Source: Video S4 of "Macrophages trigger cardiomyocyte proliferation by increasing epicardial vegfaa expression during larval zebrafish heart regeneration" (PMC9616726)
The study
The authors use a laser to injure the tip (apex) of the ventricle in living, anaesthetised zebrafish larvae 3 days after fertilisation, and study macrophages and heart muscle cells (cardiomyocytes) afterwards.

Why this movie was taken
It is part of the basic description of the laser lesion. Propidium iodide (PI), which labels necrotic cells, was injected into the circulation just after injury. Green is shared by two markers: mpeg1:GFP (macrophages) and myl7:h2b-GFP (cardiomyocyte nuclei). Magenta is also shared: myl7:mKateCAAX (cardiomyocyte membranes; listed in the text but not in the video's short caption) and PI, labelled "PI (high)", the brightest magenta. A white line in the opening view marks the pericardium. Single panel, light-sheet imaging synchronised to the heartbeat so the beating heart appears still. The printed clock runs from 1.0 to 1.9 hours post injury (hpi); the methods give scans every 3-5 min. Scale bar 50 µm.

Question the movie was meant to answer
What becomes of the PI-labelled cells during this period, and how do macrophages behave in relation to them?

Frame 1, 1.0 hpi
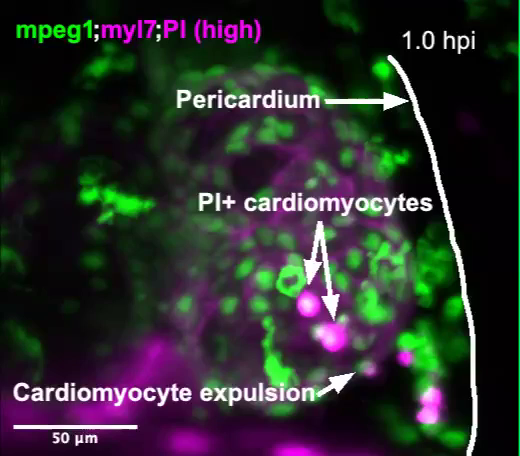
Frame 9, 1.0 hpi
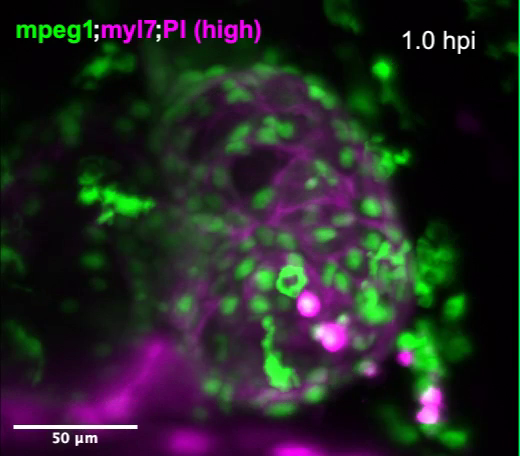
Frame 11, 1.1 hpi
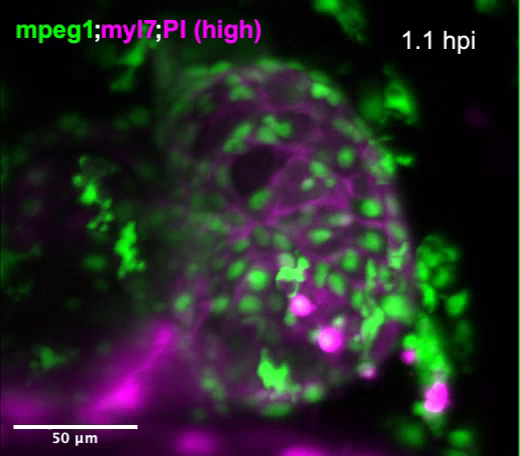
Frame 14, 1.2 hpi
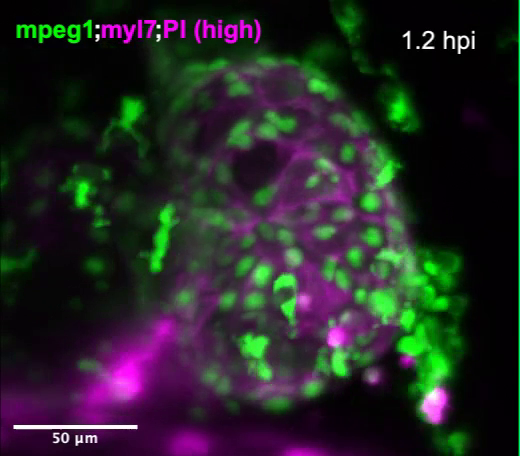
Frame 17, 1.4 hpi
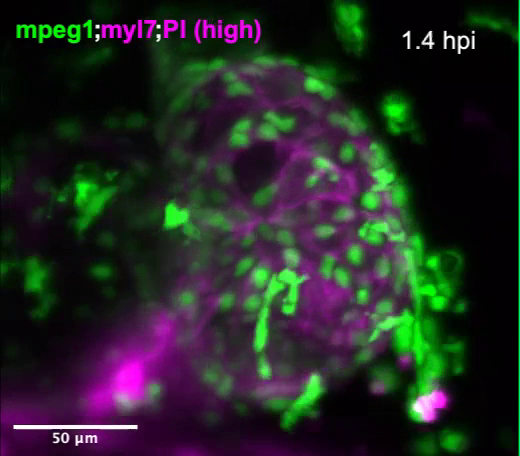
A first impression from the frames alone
A macrophage loops the same tissue site twice, and a dim round GFP body is visible there after it leaves. Seen: the loop at 1.0 hpi and the loop at 1.5-1.7 hpi lie at nearly the same place relative to the fixed cardiomyocyte nuclei, although the macrophage stretches and changes shape between them. When it moves off (frames 24-26), a dim, rounded GFP-positive body is visible at about the loop's position. Inference: the hollow may not be a macropinosome or empty vacuole, as the notes suggest. The macrophage may be wrapped around a fixed object, such as a surviving cardiomyocyte, a dead cell already emptied of PI-binding nucleic acid, or a nucleus its own brightness hid. Guarding or cupping a stressed but PI-negative cell would be unexpected behaviour.

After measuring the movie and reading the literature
Macrophage carries a persistent hollow beside a corpse
Beside a dead heart cell, one macrophage (n = 1) keeps a 7-8 µm hollow from 1.0 to about 1.7 hours after injury with no labelled nucleus visible in it, and the small green blob seen after it leaves shifts and shrinks, so it is more likely a piece of macrophage than a cell that was being guarded.

What cannot be tested comes first: the movie has no depth information and no separate colour for macrophages, so whether the hollow is a closed vacuole or an open cup, and what it holds, stays unknown. Everything below concerns one macrophage in one fish.

At the lesion border this macrophage sits beside a propidium-iodide-bright dead cell and forms a ring at 1.0 hpi. The first reader saw a ring at the same place near 1.6 hpi, then a dim green body, and suggested the macrophage had been cupping a fixed object, perhaps a stressed cardiomyocyte.

The coincidence of place is real: hollow centres in frames 9 and 20-22 lie 2-4 µm apart against neighbouring nuclei. But there are not two separate loops. A 7-8 µm hollow under a bright cap can be placed in 15 of 15 frames and is mostly enclosed in 12 of 15. A second macrophage touches it in three frames, so identity there is likely, not proven. It shifts about 5 µm relative to the tissue and follows the cap (SD 5.0 against 2.0 px), although that comparison is biased by how the cap was located.

No labelled nucleus is visible inside: green is 44-89 in 15 of 15 frames against 174-223 for the later body, while a nucleus wrapped by a macrophage process in frame 24 stays visible (1 of 1).

The later body, seen in three frames, shifts about 6 and then 3 µm beside a steady nucleus and fades from 231 to 180. A macrophage fragment fits best, by inference. Against this, its site is clear of macrophage in only 1 of 15 earlier frames.

One measurement leaves room for cargo. In frames 9-12 (4 of 4) the hollow is 19-26 levels redder than that place later; in the following 11 frames it is not. The macrophage rim is equally red, so bleed-through may explain it.

The likeliest reading is a large macrophage compartment or cup. Similar hollow macrophages appear in 2 of 4 other movies opened. The ring is visible but unremarked in Figure S2b. The nearest opened paper, PMC4553390, shows cups and a 10 µm phagosome-like structure in zebrafish microglia eating laser-killed neurons. What remains new is one instance at a heart lesion with unknown contents. It would matter only if it held necrotic remains, since the authors state that these cells clear independently of macrophage contact. Guarding of a living cardiomyocyte is not supported.

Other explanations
(1) Macrophage round an extracellular, largely emptied corpse or debris (about 23%; overlaps with a phagosome). For: at the lesion border by a PI-high corpse that fades over frames 9-15; early red excess in 4 of 4 frames; open arch. Against: the hollow shifts 5 µm; nothing distinct remains at its place in most later readings. (2) Guarding a surviving cardiomyocyte (about 3%). Against: no h2b-GFP nucleus in 15 of 15 frames though the control nucleus shows (1 of 1). For: a cell with nucleus out of the field of the hollow is not formally excluded, and the red channel is too noisy to show a membrane. (3) The later body was a nucleus or cell hidden under the saturated cap (about 7%). For: its site is at least partly covered in 14 of 15 frames. Against: dark in frame 14; shifts 6 and 3 µm against its neighbour in frames 24-26. (4) Overlap of separate processes or two macrophages in projection (about 5%). For: contact in frames 17-19. Against: continuous sphere outline in frames 20-23.

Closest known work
Nearest opened: PMC4553390 (passages): zebrafish spinal cord, UV-ablated neurons; microglia form phagocytic cups and a phagosome-like structure of 10 µm. Same: laser-killed cell, mpeg1-type phagocyte, similar cup or sphere. Differs: cargo shown there by neuronal label or annexin V. Left as new: only a single uncommented instance at the larval heart lesion at 1.0-1.7 hpi, with unknown contents. PMC9616726 (source, opened): debris internalised by macrophages at 9 hpi; this hollow not discussed. PMC7604347 (opened, passages): same heart injury, leukocyte migration; nothing on hollows in passages found. Not opened, abstract openings only: PMC9203271 (macropinosomes are large vacuoles that shrink), PMC9674339 (microglia engulf one apoptotic neuron at a time). PMC8648768 (reference list only) cites Uderhardt 2019 on macrophages cloaking microlesions, nearest to the guarding idea.

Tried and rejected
Automatic hole filling found closed holes in only 6 of 15 frames (9, 13, 14, 17, 18, 19), so 13 centres were placed by eye and enclosure re-measured by rays. Template tracking of the pale nucleus failed under the macrophage, so other nuclei were used. A PI halo as cause of the early red excess: not uniform around the corpse, but the rim is equally red, so unresolved. Red channel cannot show a membrane ghost. A search for shed macrophage fragments found nothing matching.

